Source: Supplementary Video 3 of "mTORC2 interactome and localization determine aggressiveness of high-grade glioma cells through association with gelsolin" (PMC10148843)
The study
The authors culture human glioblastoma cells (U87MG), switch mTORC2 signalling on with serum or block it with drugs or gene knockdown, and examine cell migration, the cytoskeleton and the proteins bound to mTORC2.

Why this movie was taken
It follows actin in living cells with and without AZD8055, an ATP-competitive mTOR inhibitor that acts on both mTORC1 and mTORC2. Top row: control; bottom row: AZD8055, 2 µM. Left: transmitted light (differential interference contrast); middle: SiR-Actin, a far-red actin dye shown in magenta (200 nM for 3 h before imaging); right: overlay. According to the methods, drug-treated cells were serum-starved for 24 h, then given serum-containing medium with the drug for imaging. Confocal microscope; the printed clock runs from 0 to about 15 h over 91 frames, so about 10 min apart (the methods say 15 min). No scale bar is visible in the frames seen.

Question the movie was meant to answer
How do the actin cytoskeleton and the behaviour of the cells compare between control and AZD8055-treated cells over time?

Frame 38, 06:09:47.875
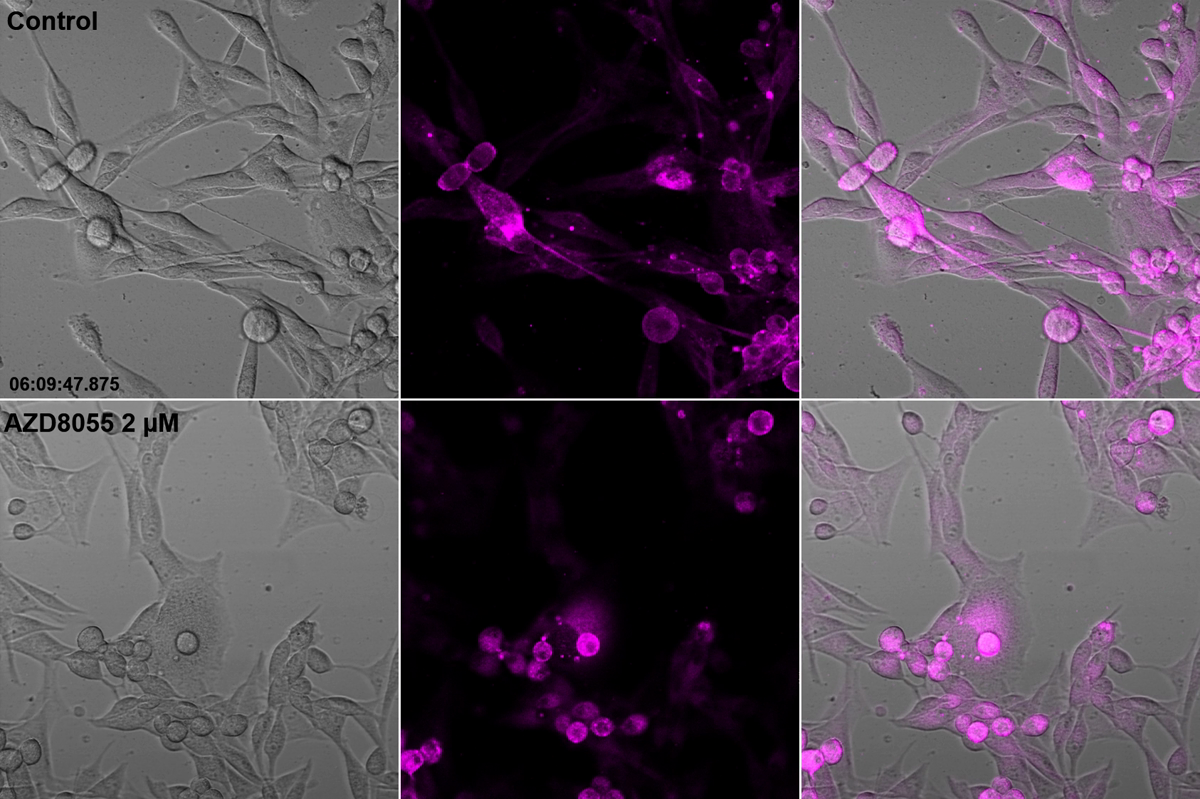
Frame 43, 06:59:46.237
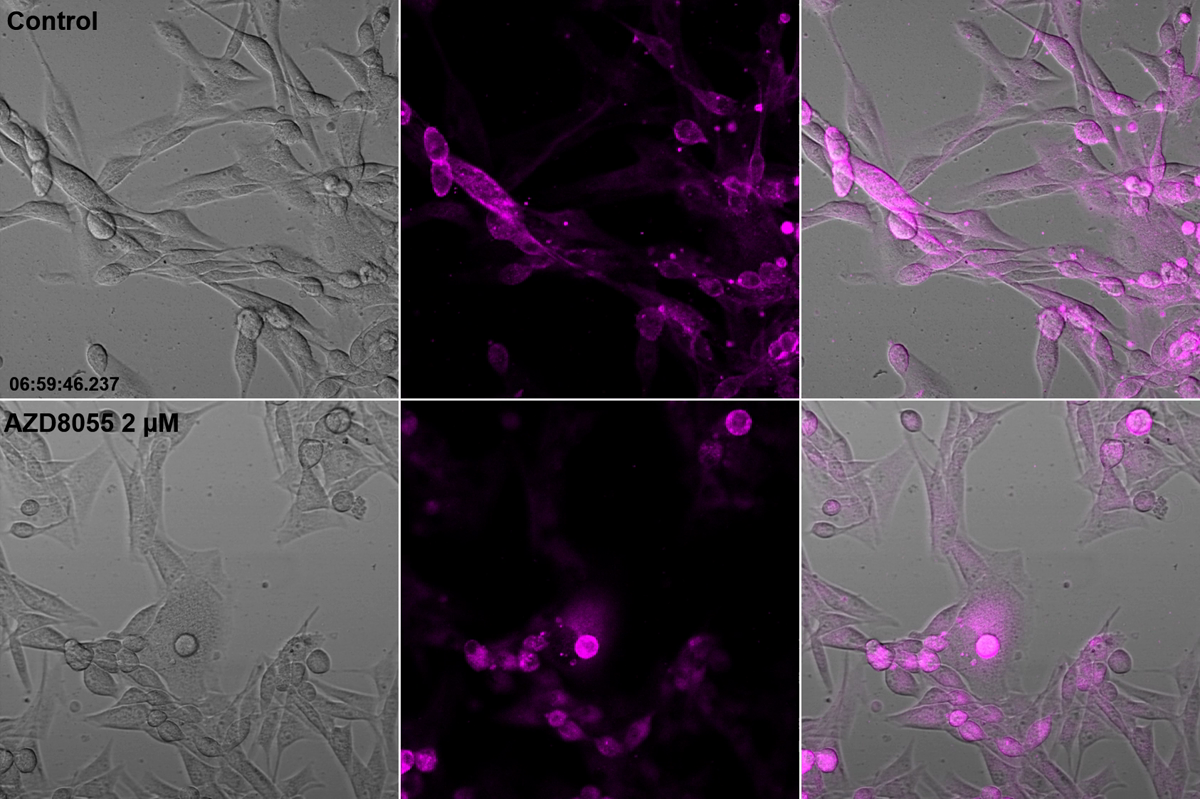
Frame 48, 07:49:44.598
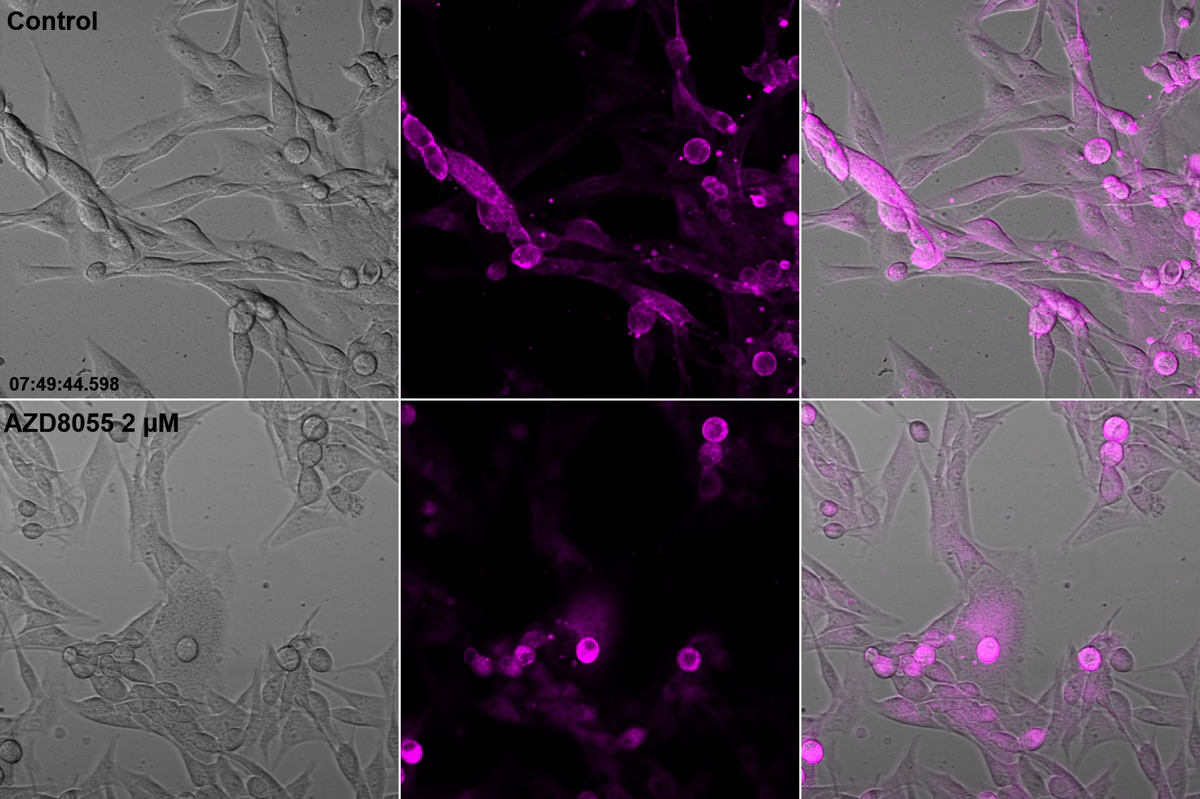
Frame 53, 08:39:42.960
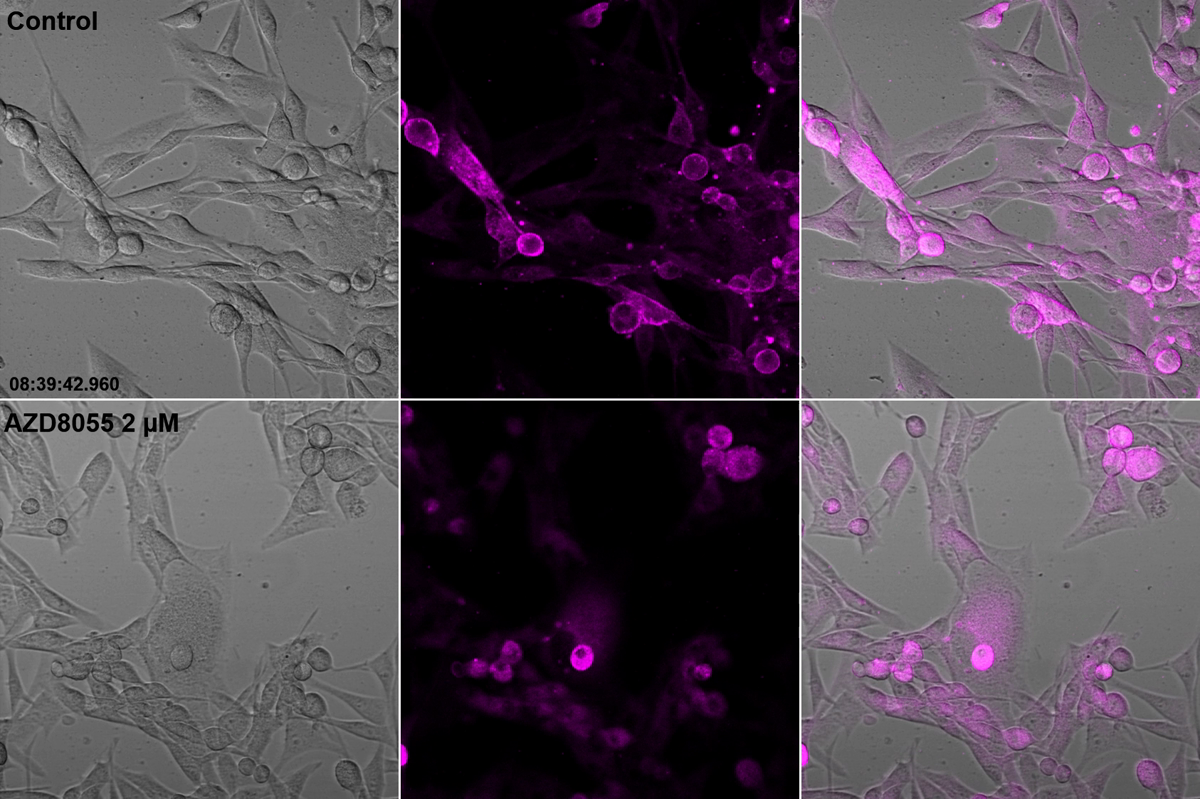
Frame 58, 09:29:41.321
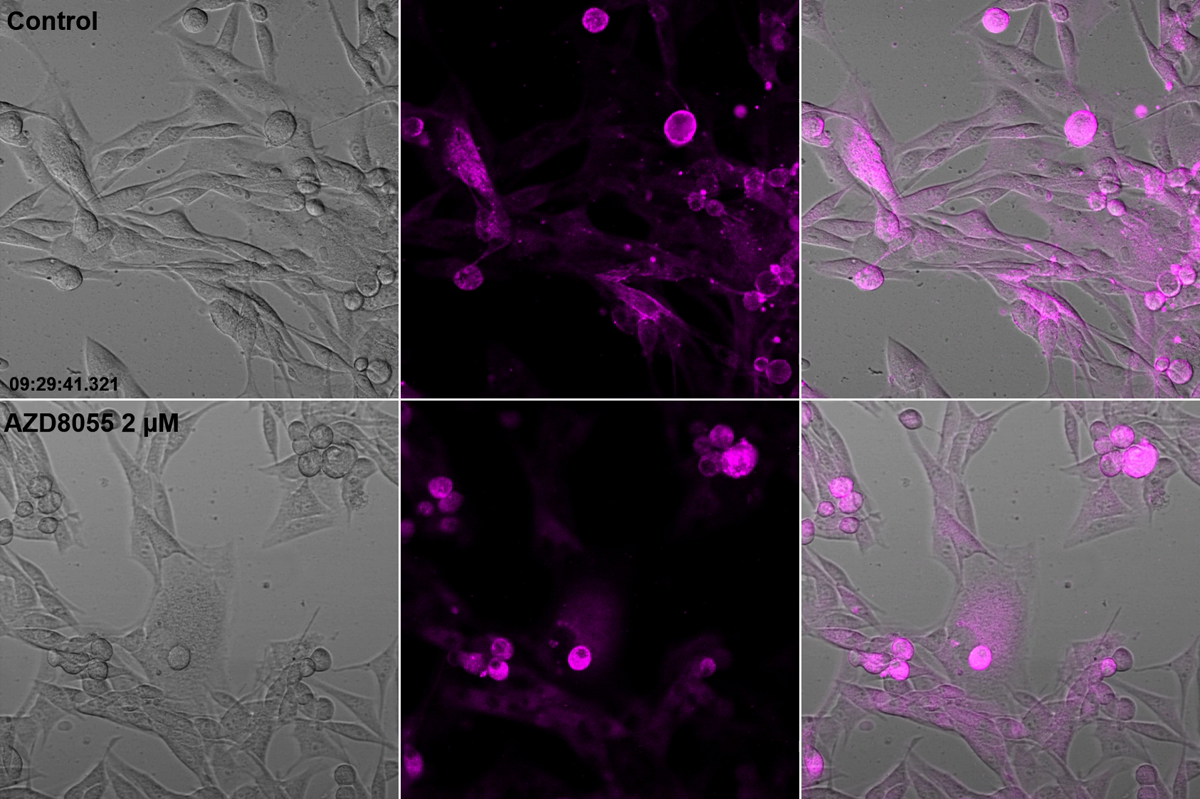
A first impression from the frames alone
A drug-treated sphere seems to stay round for roughly nine hours without dividing or spreading, which weakens the reading that treated cells divide promptly. Seen: a bright sphere keeps its place at the top of this group from about frame 34-38 to the end, while neighbours round, divide and flatten around it. Continuity through frames 57-60, when the large neighbour divides, is judged by position. My notes timed treated divisions at 20-40 min after rounding, but that counts only the cells that divided. This sphere, and the one on the giant cell, never entered the count. Inference: treated cells may split into two classes, quick dividers and cells held round for hours (mitotic arrest, failed re-adhesion or a post-mitotic block). The contrast 'fast mitosis in drug, slow in control' could therefore be a selection effect. mTORC2 loss affecting integrin-based re-adhesion is one possible cause of the long-lived class.

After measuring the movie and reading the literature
One treated cell stays round, then collapses
One drug-treated tumour cell really does stay ball-shaped for more than nine hours and then blebs and shrinks as if dying; it is more likely an unattached cell, probably a daughter of an earlier division, than one stuck in division, and it is a lone case that also has counterparts in untreated cultures.

First, what cannot be tested: there is no chromosome or death marker, and the field edge hides the sphere's origin. Whether it is in mitosis, whose daughter it is, and what the drug does to it are therefore inferred.

What is seen is solid. The named sphere (1 of 1) is followed without a gap from its entry at the treated field's upper-right edge, frame 29-31, to frame 91, in actin and DIC. Its steps are short against its diameter (median 2.2, maximum 11.7 px; 22-28 px), and it is resolved from the large neighbour that divides at frame 59. It neither divides nor spreads for about 9.4 h. The first reader missed the end: at frame 88 it blebs, then shrinks and brightens.

What it is: probably a cell that is not attached, perched above its neighbours. A 33-34 px mother in the same corner appears to divide at frame 13-14; the sphere has daughter size and stays in contact with its presumed sister until it comes into view. A metaphase-like line inside it runs on beyond the cell. I put a stranded daughter at 60%, a never-attached cell at 20% and mitotic arrest at 15%.

A test run for this revision went against a wider claim. Of eight daughters from four other treated divisions, none stayed round beyond about 2.5 h; in three of the four divisions one sister simply lagged the other. One more daughter left view still round at about 3 h. So there is no shown class of stranded treated daughters. Nor is persistence specific to the drug: an untreated pair in Video 4 stays round for about 17 h.

The reader's inference was that fast treated division could be a selection effect. The two named spheres were never seen to round up from a flat cell; the giant-cell sphere is round in frame 1. They therefore do not show such an effect. Among rounding cells timed by eye, 5 of 5 treated divided within about 65 min, while 7 of 10 controls divided in 55-200 min and 3 had not after 110-270 min. If three long-round treated spheres were arrested mitoses, that contrast would vanish, so the reader's caution is not excluded.

The source paper uses the movie for cortical actin and reports no fates in what was read. Reduced attachment after mTORC1/2 loss is known, as is uneven re-spreading of sisters. What is left is one striking cell. A histone reporter, a wider field and a dye-free control would decide.

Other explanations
1. Never-attached starting cell drifting in, about 20%. For: many frame-1 cells are round; the giant-cell sphere is one; 0 of 8 other daughters behaves like this. Against: steady contact with the presumed sister, frames 17-29. 2. Mitotic arrest ending in death, about 15%. For: round; cortical ring, rim/core 1.4-1.8 in most of frames 38-49; a bright line inside it in DIC, frames 37-50; control cells can stay round 200 min and still divide. Against: apparent division about 2.5 h earlier; daughter size; the line continues outside the cell at frames 40-42, so probably an underlying edge seen through it; ring lost after about frame 50, which could be an optical-section change; 5 of 5 timed treated mitoses finished within about 65 min. If it is arrest, the selection-effect reading returns: adding three long-round spheres as undivided mitoses changes the log-rank from z=3.3, p=0.0008 to z=0.29, p=0.77. 3. Late G1 or quiescent failure to spread caused by SiR-Actin, crowding, starvation or light: compatible with the main reading, not separable. 4. Successive cells, or artefact: about 1-5%; excluded by 10-min tracking in two channels.

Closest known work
Nearest, opened: PMC4466674 (found): rapamycin, PP242 and raptor or rictor silencing reduce adhesion of suspended cancer cells to matrix. Same: mTORC1/2 loss weakens attachment. Differs: plating assay, Rh30/HeLa/HT29, no post-mitotic cells. Opened: PMC7614879: sisters re-spread unevenly in 37% of Ras-V12 MCF10A divisions against 2.5% of controls, resolving in interphase. Same: one sister flattens before the other, as in 3 of 4 treated divisions here. Differs: no mTOR drug, no sphere for hours, no death. Opened: PMC10104879: integrin adhesion is not reinforced in mitosis. Opened: PMC4489161: PP242 alters actin and vinculin adhesions in U87vIII; no fates. Abstract only: PMC10165398, PMC12684325. What is left as new: one U87MG cell under AZD8055 that stays round over nine hours and collapses; an anecdote, not a class.

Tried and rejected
Daughter-fate count: went against a general class of treated daughters that stay round; probabilities lowered. In controls, slow or uneven re-spreading is also seen (for example after divisions at frames 15, 28 and 71), so it is not shown to be a drug effect; the control fates were not all resolvable and no rate is given. Automatic tracking of all actin-bright disks: 12-15 h tracks not accepted, since the linker can hop in crowded groups. Mother sizing by actin components failed at the crop edge, replaced by a DIC ring fit. The DIC line as a metaphase plate: dropped because it extends beyond the cell. Log-rank p values are illustrative: events were picked by actin brightness, timed by eye, one field per condition, different focal planes, related cells.

